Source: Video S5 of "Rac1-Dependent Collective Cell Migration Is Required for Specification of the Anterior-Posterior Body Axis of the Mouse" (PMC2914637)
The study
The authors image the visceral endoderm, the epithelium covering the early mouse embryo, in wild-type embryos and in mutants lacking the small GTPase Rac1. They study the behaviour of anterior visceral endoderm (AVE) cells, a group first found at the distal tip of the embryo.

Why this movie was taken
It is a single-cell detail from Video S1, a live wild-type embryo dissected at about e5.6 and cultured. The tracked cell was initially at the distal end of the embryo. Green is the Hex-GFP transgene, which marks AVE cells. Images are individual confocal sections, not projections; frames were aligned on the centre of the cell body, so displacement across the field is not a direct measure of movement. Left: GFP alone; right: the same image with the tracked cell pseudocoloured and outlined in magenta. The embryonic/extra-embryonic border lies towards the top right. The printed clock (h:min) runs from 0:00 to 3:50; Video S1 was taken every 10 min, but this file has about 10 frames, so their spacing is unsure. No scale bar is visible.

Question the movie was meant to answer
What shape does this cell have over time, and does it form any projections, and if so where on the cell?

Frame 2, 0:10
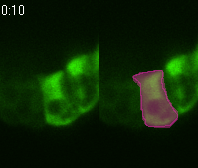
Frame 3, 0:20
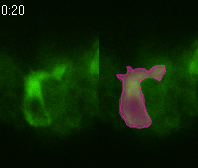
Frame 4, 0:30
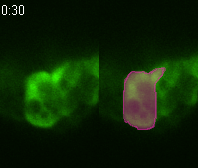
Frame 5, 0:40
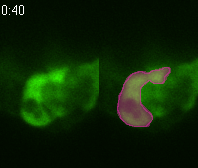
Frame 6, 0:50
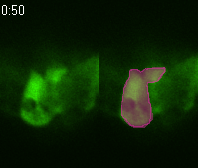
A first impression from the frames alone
Long border-directed basal reach with a broad end and narrow neck, held rather than advancing. Seen: at 0:20 Hex-GFP extends about one body width from the basal end to a broad patch beyond a thin neck. The patch stays at a similar distance through 0:50 while the link becomes weakest, and it is absent from the 1:00 section. Known: basal protrusions are described for AVE cells, and cryptic protrusions beneath neighbours for other epithelia. Inference: a broad end on a neck that thins while its reach is held looks less like a steadily advancing lamella than like an anchored, probing extension under tension, or one starting to retract or pinch. A reach-hold-release cycle would let a cell sample a path before exchanging neighbours. Section tilt could also thin the neck.

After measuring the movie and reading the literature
Apparent basal arm may be the neighbour's cytoplasm
In this one migrating mouse embryo cell, a bright patch that looks like the tip of a long arm resembles a separate patch already present next door 10 minutes earlier, and the authors' other colouring of the same embryo leaves it outside this cell, so the "reach, hold and release" is not shown, although who owns the patch remains unproven.

Whether the bright patch belongs to the tracked cell cannot be settled here: that needs the original z-stack or a membrane label. The claim concerns one cell in one embryo.

From 0:20 to 0:50 (4 of 4 frames) a Hex-GFP patch lies beyond the basal end of this columnar AVE cell, towards the extra-embryonic border. It is well above background, unclipped, and at a steady offset from the nucleus; the link to the body keeps 53-59% of the patch's contrast, drops to 37% at 0:50, and the patch is gone at 1:00. But in both earlier frames an equally bright patch lies close to the same place, beyond a gap down to background and outside the authors' outline. That it is the same patch is inferred, because the section changes in between.

Video S1 paints the cells of the same embryo. After registration the tracked cell lands on the pale-blue cell in 6 of 6 frames, and the patch falls outside it in 6 of 6. Against a simple answer, in the four frames that matter the patch lies in the dark-blue leading cell in only one; in three it is just outside. Registration is weak in frames 3 and 6, and a projection can hide a process beneath a neighbour.

I tested whether the visible link proves one cell. In Videos S6 and S7, links between a painted cell and its brightest neighbour are at least as strong as the weakest S5 link in 25 of 33 frames, while body-to-tip links inside painted cells dip to 0.80 or below in 3 of 30. So the link is ordinary for two touching cells, and somewhat unusual, though not impossible, for one.

My reading, about 55%, is a neighbour's basal cytoplasm joined by eye and by section change. A true projection, as Figure S8 draws with the full stack, remains at about 37%. Tension, anchorage and pinching are untested.

The biology proposed is already in the paper. Figure S8 presents this cell's basal projection; the text warns about trailing contours; and for leading cells Figures 9 and S9 show projections that hold direction for 20-30 min, partly retract and extend again, suggested to probe the path. Videos S6 and S7 show this on two leading cells; the one Rac1-deleted cell viewed has only brief spikes. Later light-sheet work follows emergence and retraction of basal AVE projections. What remains is a caution: this trailing cell is weak evidence for a long projection.

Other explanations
A. True basal projection of the tracked cell, as drawn in Figure S8 (about 37%). For: authors' outline in 4 of 4 frames, partial continuity in frames 3-5, basal projections established elsewhere in the paper. Against: earlier separate patch (2 of 2), S1 painting (6 of 6), link no stronger than ordinary contact between two cells.
B. Anchored probe under tension, pinching (about 4%, inside A). No test of tension or anchorage exists here; one drop in link brightness and the loss at 1:00 also fit another section.
C. Section change or tilt shaping the neck and the loss at 1:00: likely contributor under either owner, inferred. Surroundings change abruptly at frames 2-3 and 6-7; slices are 2 µm, every 10 min, one chosen per time.
D. Noise, saturation, compression: rejected; patch 127-186 against neighbour 59-84, no clipping.

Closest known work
Nearest: PMC2914637 (source, opened): same kind of basal, border-directed projections with hold and partial retraction, suggested to probe the path; dynamics given for leading cells. Left as new: only a possible hold in a trailing cell, unproven.
PMC11511681 (opened, passages): lattice light-sheet of emergence and retraction of basal AVE projections in the most anterior cells; longer in Sema6d knockouts.
PMC4216468 (opened, passages; review): basal projections in the direction of migration forming new contacts.
PMC3274502 (opened, passages): single-layered epithelium, protrusions several diameters long; no neck or hold analysis.
PMC8784505 (search entry only): cryptic lamellipodia in MDCK cells.

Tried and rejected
Free registration jumped scale and angle for frames 3, 6, 7, 10. The next run used a wrong colour-panel offset and 36-37° rotations for frames 3 and 6, which had slightly higher r (0.77 and 0.78 against 0.71 and 0.75 when restricted); under those the patch was also uncoloured but the panel offset was wrong, so I do not use it. Rotation and scale were then restricted to the range of the well-fitting frames; frames 3 and 6 are therefore weak. Link control: frames within a movie are not independent, S6 and S7 are viewed more face-on, and masks are hand-drawn. Frames 8-10 viewed, not measured. All distances in pixels; Figure S8 scale bar not used.

